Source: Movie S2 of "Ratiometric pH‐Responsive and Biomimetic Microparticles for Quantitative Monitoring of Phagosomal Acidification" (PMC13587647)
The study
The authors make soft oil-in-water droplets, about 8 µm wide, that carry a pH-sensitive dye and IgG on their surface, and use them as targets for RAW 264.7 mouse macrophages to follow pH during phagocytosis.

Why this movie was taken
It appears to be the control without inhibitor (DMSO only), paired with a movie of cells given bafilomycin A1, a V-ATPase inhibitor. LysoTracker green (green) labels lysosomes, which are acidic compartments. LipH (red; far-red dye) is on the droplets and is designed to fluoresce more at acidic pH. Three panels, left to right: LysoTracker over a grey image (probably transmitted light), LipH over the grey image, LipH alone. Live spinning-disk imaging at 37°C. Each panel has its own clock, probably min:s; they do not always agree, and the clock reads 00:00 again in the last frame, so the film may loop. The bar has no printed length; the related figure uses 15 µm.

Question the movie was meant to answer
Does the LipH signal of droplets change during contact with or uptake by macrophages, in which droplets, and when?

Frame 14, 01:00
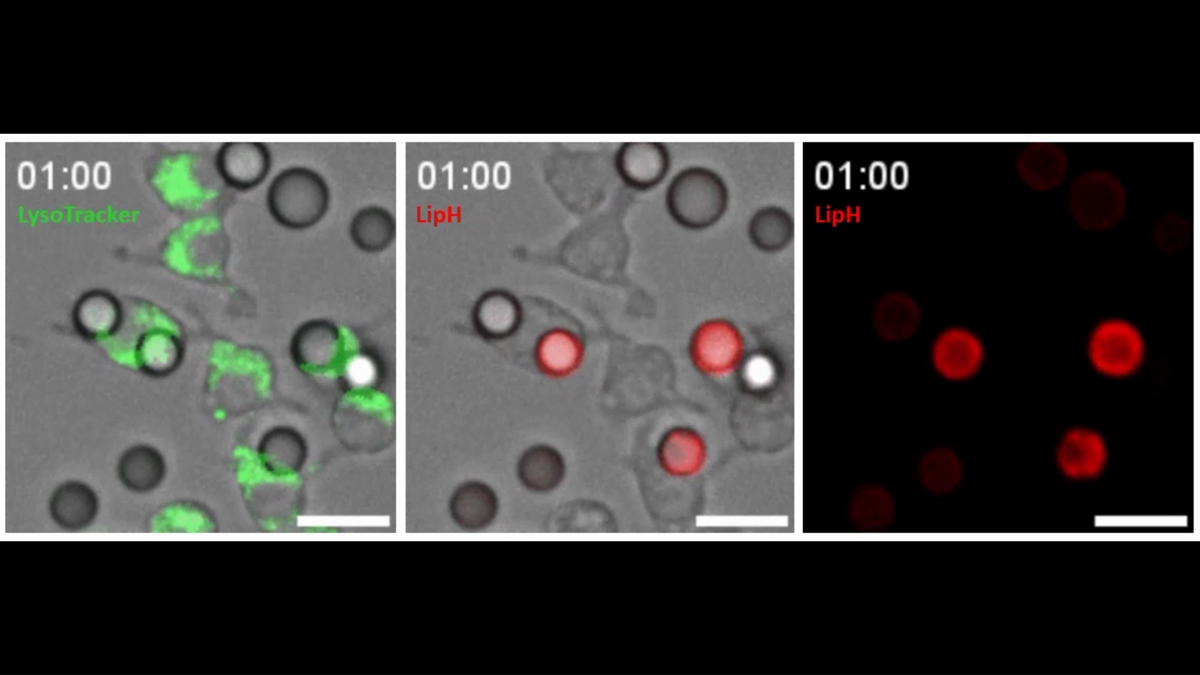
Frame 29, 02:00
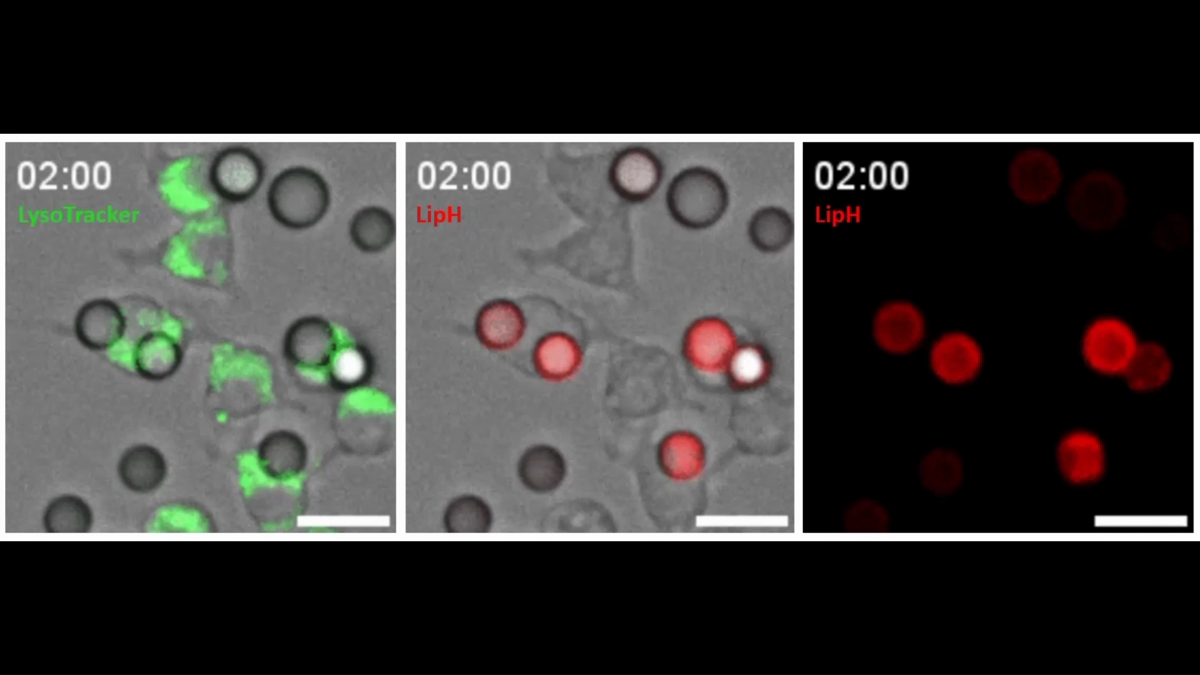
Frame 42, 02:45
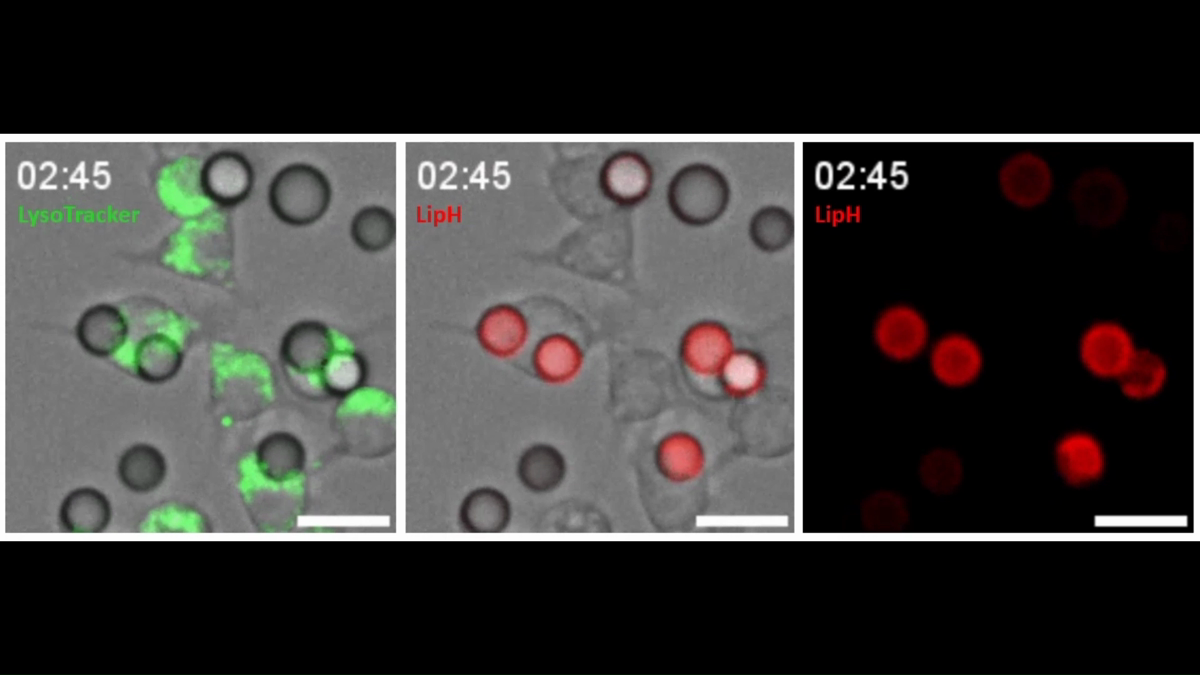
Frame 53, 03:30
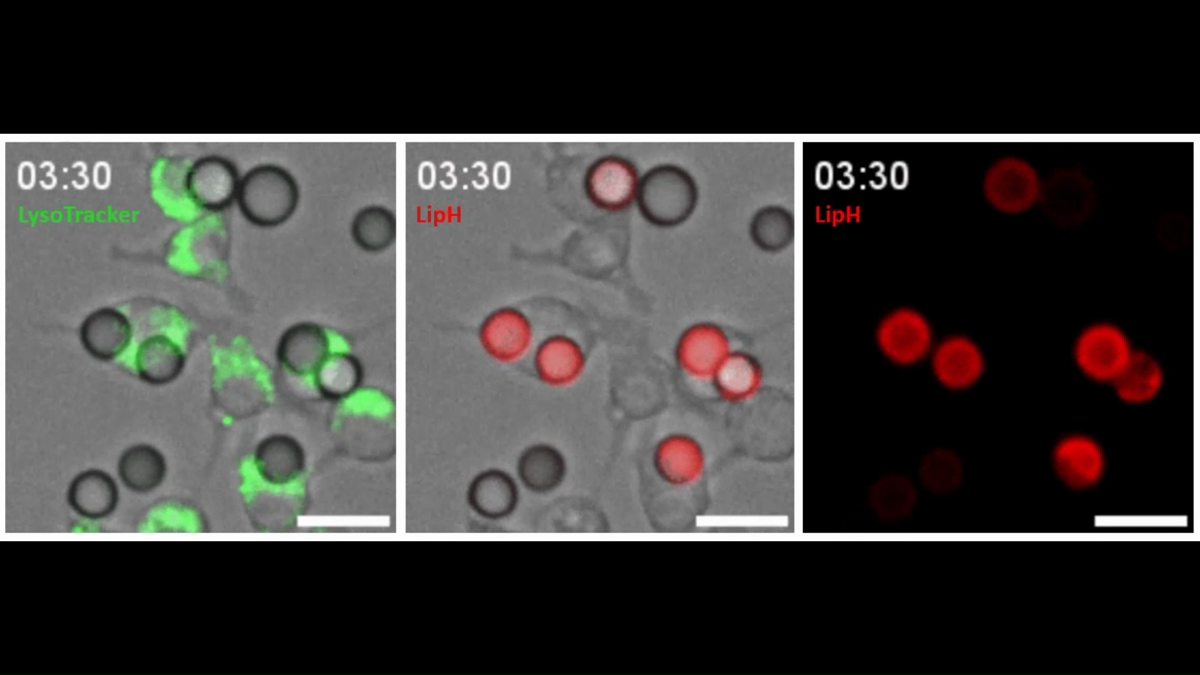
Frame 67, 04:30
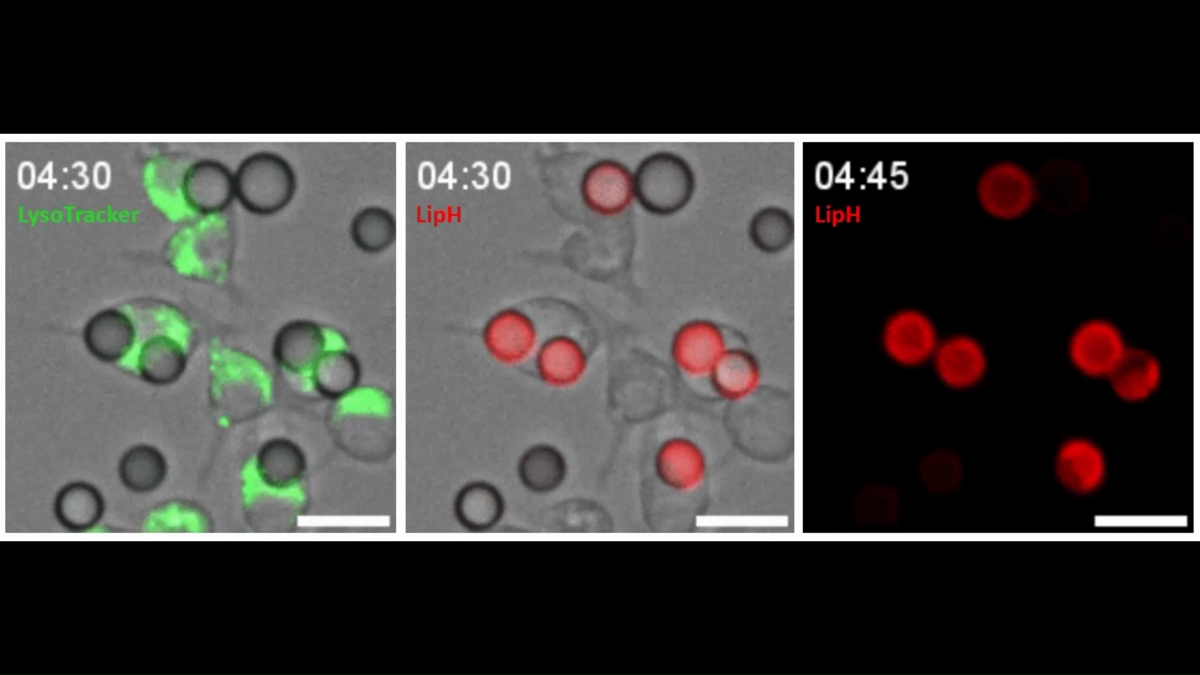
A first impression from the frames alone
Acidification-like rise has a sharp onset while lysosomes touch only one side. Frames: LipH on this droplet is very faint through 00:45, at or below the free droplets. It is visibly higher at the next 15 s time point, then climbs evenly around the droplet until about 04:00. LysoTracker-labelled compartments stay mostly on the inner side. Inference: the break from flat to steady climb could mark phagosome sealing, followed by V-ATPase on the new membrane or delivered by early endosomes, before much lysosome fusion. The droplet also loses its bright transmitted-light centre during the early rise, so some of the onset may come from entering the focal plane.

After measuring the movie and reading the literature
Swallowed droplet turns acidic right after engulfment
One droplet at a macrophage's edge brightens about tenfold with an abrupt start near one minute, most likely because it has just been sealed inside the cell, while stained acidic compartments touch only a small part of its visible rim.

What cannot be tested first: Movie S2 displays no actin, reference dye, quencher or fusion marker, so sealing, the source of V-ATPase and lysosome fusion are not seen in this droplet.

What is there. The left macrophage holds one bright droplet; a second sits at its outer end. Between 0:00 and 0:45 this outer droplet is dimmer in LipH (11-18 grey levels) than a free droplet (37-38). From 1:00 it climbs by 14-17 levels per 15 s and flattens near 154-160 by about 4:00. The break is far above step noise of 1-2 levels; a delayed exponential places it near 55 s. The climb is even around the droplet. LysoTracker stays on the cell-body side: 11% of the rim before onset, 17% at 2:00, 39% at the end. The first reader described this one droplet correctly.

Is it focus? Partly, at the very start. The transmitted-light centre is brightest when LipH is lowest, so the dip and first step may include an axial shift. But at matched centre brightness LipH is 2.7-3.4 times higher later, and the inner droplet loses its bright centre with nearly constant LipH.

What it means. In Movie S1 (one droplet) the actin cup is open in frame 1 and closed by frame 7; LipH then rises several-fold while the reference dye stays flat. With bafilomycin 0 of 4 droplets sustain a comparable rise, though one flickers. Acidification through V-ATPase from about the time of sealing is the best explanation; for S2 it is inferred. The claim that it precedes much lysosome involvement is weaker. Of two S2 droplets with a usable onset, the outer one passes half its rise at 14-17% contact, but the upper-left one, which starts with 0%, has 31% at half rise. LysoTracker shows acidity, not fusion, and the view is flat.

Is it new? No. The paper states that acidification begins once the droplet is enclosed, plots seven traces aligned to closure, gives tau 69 s and the bafilomycin control. LysoTracker is measured only per cell; figure images could not be opened. That acidification need not wait for lysosome fusion is long established: PMC2699028 says so, citing work from 1983 to 1994.

Verdict. A genuine example of the paper's own main result, plus a rim-contact detail from one droplet that a second does not clearly repeat. Low interest.

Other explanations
1. Entry into the focal plane explains the whole rise: about 5%. For: LipH is lowest when the transmitted-light centre is brightest. Against: 2.7-3.4-fold rise at matched centre brightness; inner droplet dims similarly with flat LipH; plateau about four times the free-droplet start. 2. Focus adds to the 0:30 dip and 0:45-1:00 step: about 60%; onset uncertain by one or two points. 3. Fusion from the existing lysosome contact drives the rise: about 30%, not excluded. For: contact exists from 0:00 and a mixed lumen would acidify evenly (inference); in the upper-left droplet contact spreads along with the rise. Against: only 11-17% contact during the steep phase of the outer droplet, but in two dimensions. 4. Display, bleaching or loop artefact: rejected; neither the free nor the inner droplet steps then.

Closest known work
Nearest: PMC13587647 (source, opened): same cells and droplets, same onset at cup closure, with reference dye; does not analyse lysosome contact. PMC2699028 (opened, passages): InlA beads in epithelial cells; acidification 3-4 min after internalisation, LysoTracker-scored fusion 74-120 min; states that the pH drop does not depend on lysosome fusion and is driven by plasma-membrane-derived V-ATPase, citing McNeil 1983, Lukacs 1990 and Bouvier 1994 (not opened). PMC3485219 (opened, passages): LysoTracker and lysosomal dextran scored separately for IgG particles in smooth muscle cells, pulse-chase. PMC3335809 (opened, passages): Rab20 and maturation in RAW264 with IgG erythrocytes. PMC2796722 (abstract opening only): V-ATPase absent from plasma membrane, delivered by endosomes. Left as new: only a rim-contact number for one droplet.

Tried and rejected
Ring-tracking of the bright droplet by the right cell and of the upper-left droplet failed and was redone on LipH. Upper-left: LipH 36 -> 23 by 1:45, then 38 at 2:00 and up to 118 at 8:00, while its transmitted-light centre brightens at onset. The bright right-hand one jumps 4 -> 55 in one time point while losing its bright centre: focus-confounded, not counted. Three other bound droplets in S2 (inner, right, lower) were already bright, so show no onset; lower rises about 50% more and starts with 25% contact. First S1 and S3 measurements failed (S1 again) and were redone. In S3 the top droplet flickers between about 4 and 32 from about 4:15; the paper mentions flickering without BafA1; cause here unknown and the time sampling mixes repeats.

